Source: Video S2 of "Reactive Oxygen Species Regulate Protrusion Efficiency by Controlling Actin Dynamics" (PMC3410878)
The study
The authors use PtK1 cells, an epithelial line from marsupial kidney that forms large, thin cell fronts, to test whether and how reactive oxygen species, here hydrogen peroxide (H2O2), affect cell migration, the behaviour of the cell edge and the actin cytoskeleton.

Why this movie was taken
It is the H2O2-treated case in a set of live recordings of the cell edge; companion movies show cells given control medium, or H2O2 together with a scavenger. Cells were starved overnight in low serum (0.5% FBS), filmed for 15 min in medium only, then for 45 min in medium containing 500 µM H2O2. A black frame marks the start of the H2O2 treatment. It is a single-panel, phase-contrast movie with no fluorescent marker, so grey levels do not report any particular molecule. It was taken with a 20X (x1.5) phase objective at 37°C, one image every 20 s, about 60 min in total. No clock or scale bar is printed in the frames.

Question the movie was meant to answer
How do the outer edges of the cells behave before and after H2O2 is added, and does anything about their movement change?

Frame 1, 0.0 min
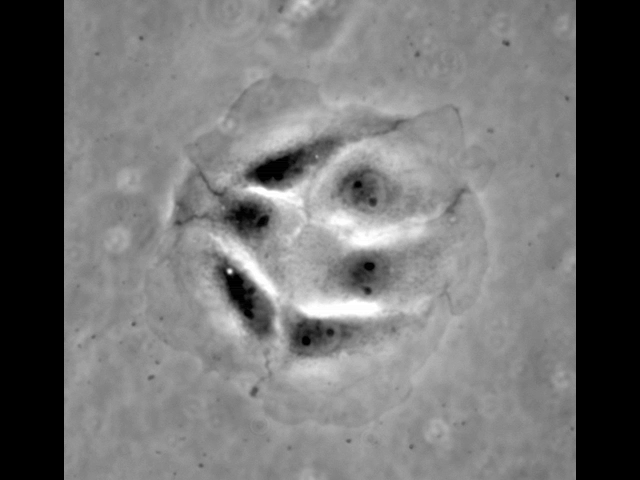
This is a small epithelial island of about six PtK1 cells, each holding its neighbours through cell-cell junctions on the inside and spreading a broad, very thin sheet over the glass on the outside. The thick cell bodies, with nuclei and dense nucleoli, are gathered in the centre, and the phase halos between them suggest that neighbouring bodies rise steeply at their shared borders. Almost every cell has a free edge, so the island has a nearly continuous ring of lamella and no single front.

In migrating epithelial cells generally, Arp2/3 and other nucleators drive actin assembly at such an edge, pushing the membrane out, while the network flows rearward and myosin II contracts it further back; cofilin recycles filaments and focal adhesions give traction. Edge movement reflects the balance of these processes, which H2O2 could shift by oxidising regulatory enzymes such as phosphatases. Phase contrast shows only the resulting edge movement.

Now the island is in its low-serum baseline, before H2O2. The cells are well spread and attached, with smooth, gently lobed margins, a few dark folds or overlaps where neighbours meet near the rim, and no blebbing or rounding. A single frame cannot say whether any edge is advancing or retracting.

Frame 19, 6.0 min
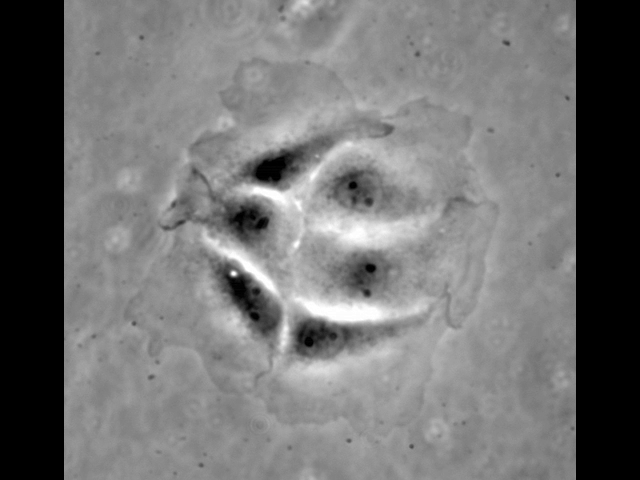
Before any H2O2 arrives, the island is already spreading, but each cell drives its own stretch of edge and there is no shared direction. The uppermost cell pushes its thin lamella outward and sideways as a broad lobe over the full six minutes, and the lower-left cell also extends outward, with a notch left between its lobes. The bottom margin changes less. This patchiness probably means actin assembly outpaces rearward flow and retraction only locally, so low serum has not silenced the protrusion machinery.

Not all of the new edge stays flat: the small left-hand cell ends in a dark, folded tip, and a fold runs behind the right-hand rim. These are probably ruffles, where membrane lifts before adhering.

Inside, nuclei hardly move, but the borders around the small central-left cell brighten and become beaded. Neighbours pulling outward may be straining these junctions, although steeper cell bodies would also strengthen the phase halo.

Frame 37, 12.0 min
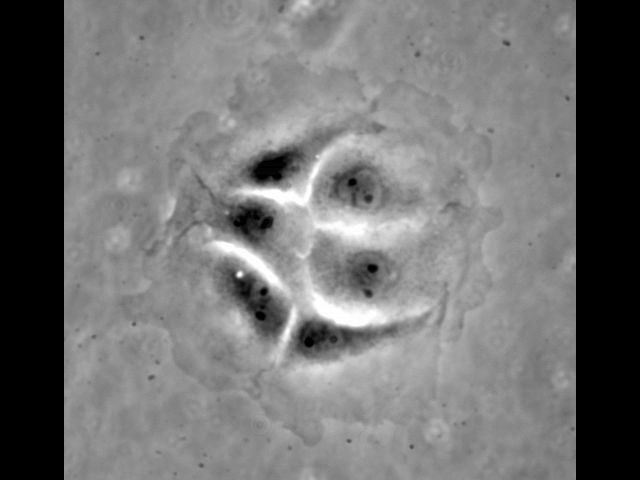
Still in plain medium by the schedule, the island's edges spread further, so H2O2 is not needed for vigorous protrusion. From about 9 min, small rounded lobes appear around much of the rim: the upper cell sends one out on its left flank, the upper-right cell pushes its lamella outward, and the bottom edge, quiet earlier, now extends a lobe too. The lower-left cell advances into part of its notch while a neighbouring lobe pulls back, so gain and loss coexist along one edge. Scalloping on this scale probably reflects local bursts of actin assembly.

The dark folds at the right rim and at the small left cell's tip fade as membrane there seems to flatten and spread, though some ruffles could instead be drawn back in.

Inside, the small central-left cell's beaded border becomes a continuous, convex contour displaced toward its right-hand neighbours. The earlier beading therefore did not lead to visible junction rupture; contacts are more likely remodelling, perhaps with this cell slipping a thin tongue over or under them.

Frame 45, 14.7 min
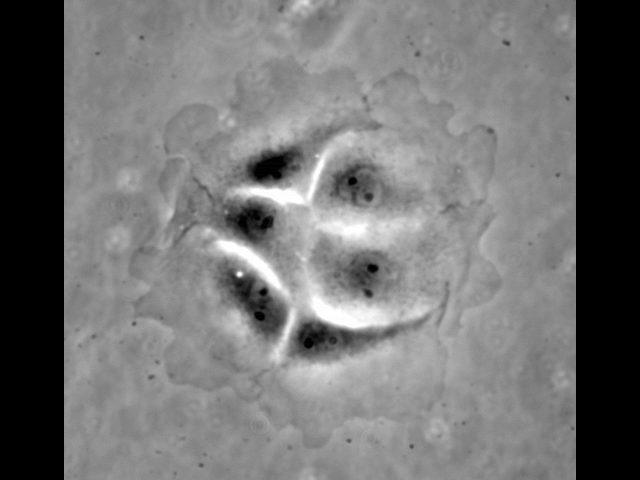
The island ends its baseline, by the schedule, still spreading through separate lobes and still not travelling as a group. The upper cell enlarges the lobe on its left flank into a broad, rounded flap, while the small left-hand cell puts out a narrower lobe just below it. The right-hand cells push forward two lobes, yet the pointed corner between them draws back into a concave stretch, and the lower-left cell also widens its edge. Advance therefore exceeds retraction over much of the rim, probably because local actin assembly and new adhesion outpace rearward flow, while neighbouring stretches stall or are pulled in. Later protrusion must be judged against this active baseline.

Dark folds persist near the right rim and in the small left cell, so the flattening noted earlier was only partial.

Inside, the small cell's convex contour fades to a faint kink without a gap opening. Its presumed tongue has probably thinned or withdrawn, and the neighbours stay joined with their nuclei almost still.

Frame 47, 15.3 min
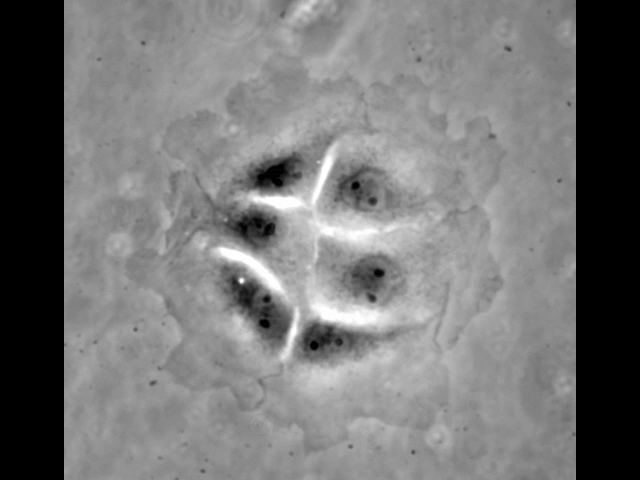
The island has probably just entered the H2O2 phase, with cells still joined and spread, and no blebbing, rounding or general collapse. Its margin has nevertheless been redrawn: the upper cell pushes its top lobe further out, while its formerly smooth left flap becomes scalloped. The right-hand cells fill the concave stretch between their lobes. On the opposite side, the small left cell's lobe collapses into folds, and the lower-left cell loses an outward projection, leaving a hollow. Protrusion has therefore shifted around the rim, with no clear sign of a uniform increase.

H2O2 might already be altering signalling to actin, but this much change across 40 labelled seconds suggests that the medium exchange took longer than the labels show. Ongoing lobe turnover, or fluid flow and cooling during the exchange, could also explain it.

Inside, the junctional contours sharpen without gaps; refocusing could contribute, so this does not establish junction tightening.

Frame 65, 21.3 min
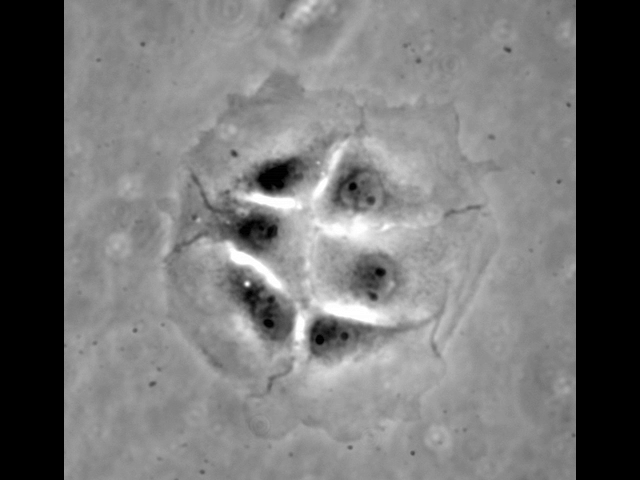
Net retraction now replaces the spreading of the baseline. The lobed margin persists until about 16 min, then the island loses roughly a tenth of its spread area by 21.3 min. From about 17 to 18 min the lower-left and right-hand cells draw in their lobes and smooth their edges, and the upper-right cell follows, leaving a straighter margin with a pointed strand that looks like a retraction fibre. The upper cell also loses its left flap. The response is not uniform: the bottom cell still extends its left side while its central lobe shrinks, and a smaller peak survives at the top.

Straight edges between pointed corners suggest membrane under tension between remaining adhesions. Probably actomyosin contraction or rearward flow has outpaced local assembly; reduced assembly or weaker adhesion could look similar. H2O2 need not be the cause: the companion island given control medium also turns from spreading to shrinking within minutes of its own exchange, though it has lost only about 3% from its peak by this time. The exchange itself probably contributes, and H2O2 may hasten or deepen the withdrawal.

Dark lines sharpen where neighbours meet near the rim, probably overlaps being compressed. The bodies shift slightly and stay joined, so this is mostly edge remodelling, not rounding or detachment.

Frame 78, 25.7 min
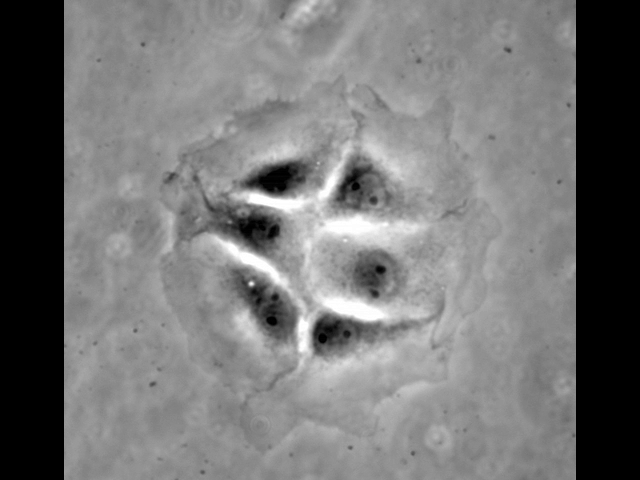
Protrusion restarts in places, so the withdrawal described at 21.3 min was not a lasting shutdown of the edge. From about 23 min the lower-left cell pushes a faint, thin lamella beyond its straight margin, and by 25 min the right-hand cell has broken its taut edge into new scallops. The small left cell sends out a dark, curled lobe, and a folded flap appears where the two upper cells meet; both are probably ruffles with poor adhesion.

Elsewhere retraction continues. The upper cell loses its old peak and left flank, leaving a low rim with fine spikes that may be retraction fibres, while the bottom cell draws its right side into a deep concavity and extends a pointed left corner. The cells therefore retain actin assembly but probably hold new lamella less stably, through altered adhesion or contraction; baseline lobe turnover remains an alternative.

The dark line below the small left cell fades as its neighbour respreads, consistent with relaxing compression there. Bodies stay joined and nuclei almost still.

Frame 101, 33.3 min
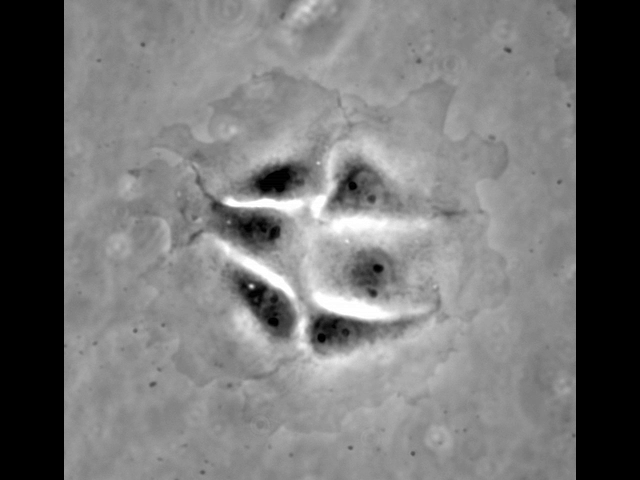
Broad protrusion returns to much of the island's rim, each cell still pushing outward on its own. From about 28 min the upper cell rebuilds its crown, turning the low, spiky rim into a wide, thin lobe, then adds another on its left flank. The small left cell's dark, curled tip gives way to a flatter, widening lamella, and the upper-right cell extends a rounded side lobe after about 30 min. The lower-left cell also spreads with a scalloped edge. The bottom cell first fills its right-hand concavity, then loses its pointed left corner, so retraction continues locally.

Because several lobes enlarge over minutes, my suggestion at 25.7 min that new lamella was held less stably now looks doubtful. Probably actin assembly and adhesion again outpace rearward flow, perhaps through H2O2-altered signalling, but recovery from the medium exchange fits too, and baseline spreading was also vigorous.

Inside, borders between bodies bend and sharpen without gaps, and nuclei barely move: the edges spread while the island stays put.

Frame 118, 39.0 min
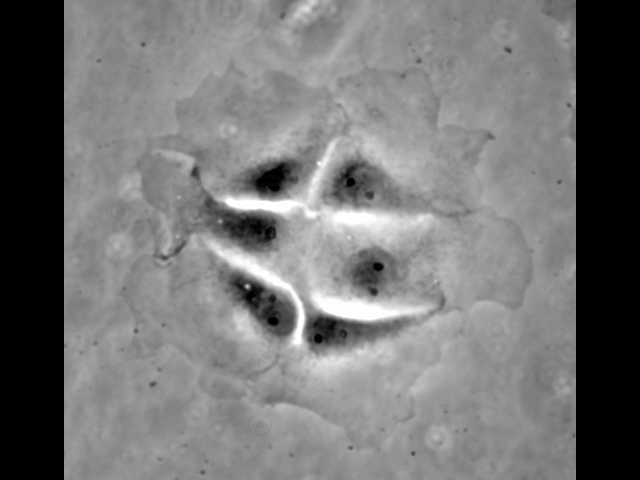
The cells now build fewer, broader lamellae while other stretches of the same edge withdraw. The right-hand cell merges its scallops into one smooth, rounded sheet that keeps advancing, and the upper-right cell widens its crown while its side lobe shrinks to a pointed corner from about 37 min. The upper cell fills out its left flank. Probably actin assembly is now coordinated over wider stretches of these edges, with adhesions holding the new lamella. H2O2-altered signalling could drive this, but the baseline also produced broad lobes.

The bottom cell pulls its left margin inward while its right part extends to a blunt point. The small left cell's widening, noted at 33.3 min, does not last: its lamella folds, ending in a dark curl by 39 min, probably a poorly attached ruffle.

Inside, the border between the two upper cells straightens and the bright node at its base thins, without a gap. Pull from the spreading sheets may be tensing it, though changing cell height would alter the halo too.

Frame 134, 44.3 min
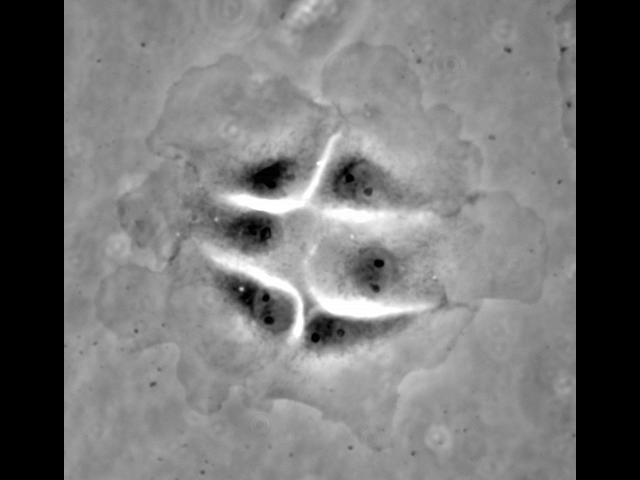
Most of the island's cells now protrude at the same time, and the new lamellae last longer than the shifting lobes seen at the end of the baseline; the island covers roughly a tenth more glass than it did then. The upper-right cell pushes its crown steadily outward into a rounded sheet, the upper cell smooths and widens its left flank, and the right-hand cell's sheet keeps advancing. The lower-left cell extends on two sides. Probably actin assembly and new adhesion outpace rearward flow around much of the rim; this fits a stimulatory effect of H2O2, but one island cannot prove it.

The two upper cells do not advance as one front. From about 41 min their crowns separate at the rim and a cleft of bare glass opens between them, so each cell drives its own sheet while the shared border lags behind. The small left cell's dark curl opens from about 40 min and its lamella spreads, mottled, so that ruffle was recoverable. The upper-right cell replaces its pointed corner with low scallops, while the bottom cell draws in its right margin, so retraction persists locally.

Inside, the node beneath the upper cells resolves into a clean vertex, and a faint contour reappears beside the small central-left cell, now bowed toward it. Cell overlap or height is probably changing there; no gap opens between the bodies.

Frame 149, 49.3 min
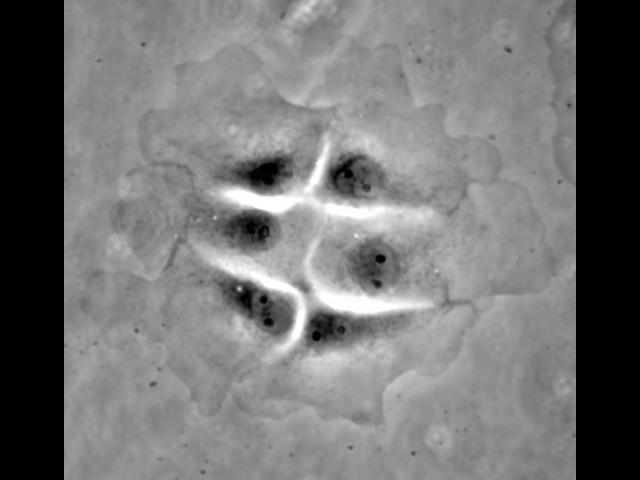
The island keeps widening a little: most cells hold the lamella gained earlier and several add to it, probably because actin assembly and new adhesion still outpace rearward flow. The upper cell raises its crown and rounds out its left flank, and the lower-left cell's outer lobe advances. The small left cell flattens into a broader sheet, further evidence that its earlier curl was reversible. The upper-right cell shifts its growth: one low scallop swells into a rounded side lobe while its crown narrows and becomes angular. The right-hand cell's smooth front breaks into scallops and a pointed corner, so its broad advance is less uniform.

Retraction is local. The cleft between the two upper crowns deepens as its floor draws back toward the cell bodies, leaving a sharp, concave rim that probably marks contracting lamella. The bottom cell shortens its central point to a corner and draws in its right margin, but fills the hollow on its left. A separate cell at the edge of the field also extends toward the island, so protrusion is not confined to this group, though this does not isolate H2O2 as the cause.

Inside, the contour beside the small central-left cell becomes continuous up to the upper vertex, and the border between the two lowest cells lengthens outward. Overlap or cell height is probably changing there; no gap opens between the bodies and nuclei barely move.

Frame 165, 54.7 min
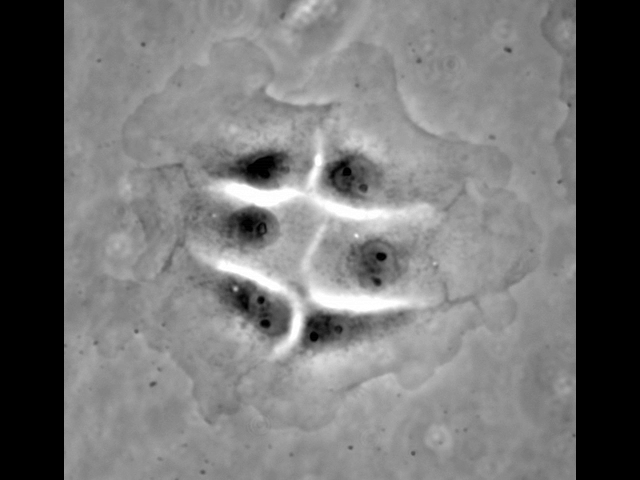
The island stops widening evenly and trades edge: some cells still protrude while others lose lamella over a minute or two. The upper cell smooths its left flank into a broad, advancing arc and rounds its crown. The upper-right cell withdraws the shoulder between crown and side lobe, leaving a long concave edge, yet spreads a thin skirt of lamella sideways into the cleft beside the upper cell. Between 51 and 52 min the bottom cell loses its lower corner, and the right-hand cell draws in its lower corner while a lobe emerges beside it. The lower-left cell keeps its large outer lobe, a sheet so thin that its outline is nearly lost against the glass; it has now stood for over ten minutes. Probably adhesions fail locally and contraction or rearward flow then clears poorly held lamella, while better anchored sheets persist. H2O2 therefore does not sustain protrusion uniformly.

The small left and central-left cells in my notes are probably one cell: its nucleus lies between the borders, and its lamella, now folding and narrowing again, lies outside.

Its inner border straightens and fades near the upper vertex, while the upper cells' border gains a bright bead; changing height or overlap is likelier than rupture, as no gap opens between the bodies.

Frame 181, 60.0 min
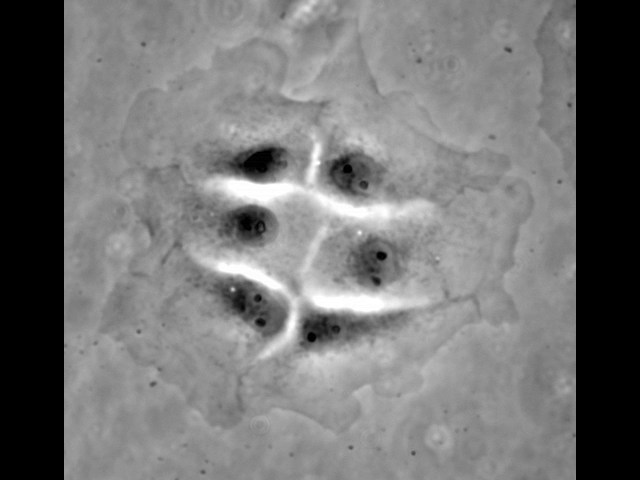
The island ends the recording joined and still remodelling its edge, with H2O2 neither freezing protrusion nor keeping it uniform. The upper-right cell draws in the sides of its crown while the tip still lengthens, turning a broad sheet into a narrow, pointed process; protrusion probably continues at the tip while contraction clears the flanks. From about 58 min it also partly refills its concave shoulder. The lower-left cell's standing outer lobe now darkens, folds and draws in its outer margin, probably a thin sheet losing adhesion and thickening as it retracts, while the edge next to it advances. The small left cell's folded lamella also draws in. The right-hand cell withdraws its mid-front while pushing out its upper corner, and the bottom cell opens hollows between lobes. The separate cell at the right of the field also advances. Probably local actin assembly and adhesion compete with contraction throughout.

The upper border's bead now sits slightly to one side, so it may be a granule rather than a change in height.

Overall, withdrawal gave way to broad protrusion, then mixed turnover. The companion control island also withdrew after its medium exchange but did not regain its earlier extent, and the island given H2O2 with scavenger hardly changed area. Late spreading beyond the baseline is therefore the part that best fits H2O2, although each condition here is one island.

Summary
The island's joined PtK1 cells each extend a thin lamella from their own free edge, while nuclei and junctional borders stay central. Edge position probably reflects actin assembly and adhesion pushing against rearward flow and contraction; phase contrast shows only the outcome.

In medium alone (0–14.7 min), the cells spread, gaining about a tenth in area, and their smooth margins broke into small, shifting lobes. The black frame marking H2O2 is at 15 min, but the edge changes so much across it that the real pause was probably some minutes. The lobed margin lasted to about 16 min, then several cells withdrew, leaving straight or concave edges and fine spikes; area fell about 10% to a low near 24 min. Protrusion restarted locally at about 23 min and became widespread from 28 min. By 44–50 min most cells held broad lamellae and the island covered roughly 10–15% more glass than at the end of baseline, while a cleft opened between the two upper crowns. From about 51 min, gain and loss were mixed again, with little net change. No cell rounded up or blebbed, and the island spread without travelling as a group.

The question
Edge behaviour changes: small, short-lived lobes at 14.7 min, withdrawn and taut margins at 21.3–25.7 min, then larger, longer-lasting lamellae by 44.3 min. The companion movies help separate causes. The control-medium island also spread before its exchange, then lost about 9% from its peak (18 to 32 min) and ended slightly below its end-of-baseline area. The withdrawal is therefore not specific to H2O2, although it came faster here. The island given H2O2 with scavenger stayed within about 2% of its starting area. Only the H2O2 island outgrew its baseline, which supports H2O2 promoting protrusion after a delay. The effect is neither immediate nor uniform, and its net spreading, about 1% per minute, is not clearly faster than in its own baseline (about 0.7–0.8%). Each condition is one island, so edge speeds over many cells are needed. Directed migration is not shown.

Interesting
1. Withdrawal precedes broad protrusion (21.3–25.7 versus 33.3–44.3 min). Because the control island also withdraws, the exchange probably perturbs the edge, while recovery beyond baseline may be the H2O2 response. I am confident of the sequence, less of the cause. Test with repeated mock exchanges, H2O2 doses, myosin inhibition and actin speckle imaging.

2. The dark lines where the right-hand cell meets its neighbours near the rim persist in similar places while the free edge beyond them is rebuilt, and the two upper crowns advance while the border between them lags, leaving a cleft (41–49 min). Cell contacts or adhesions there might anchor the lamella. Both observations are fairly clear; anchoring is a guess. Test with labelled cadherin and paxillin, then ablate these sites.

3. The border between the central-left and right-hand cells changes from beaded, to diffuse at 14.7 min, to straight and bright at 60 min. Junction tension or cell height may be changing; confidence is low, because the halo depends on height and focus, and the change began before H2O2. Test with labelled E-cadherin or ZO-1, confocal height measurements and laser-cut recoil.

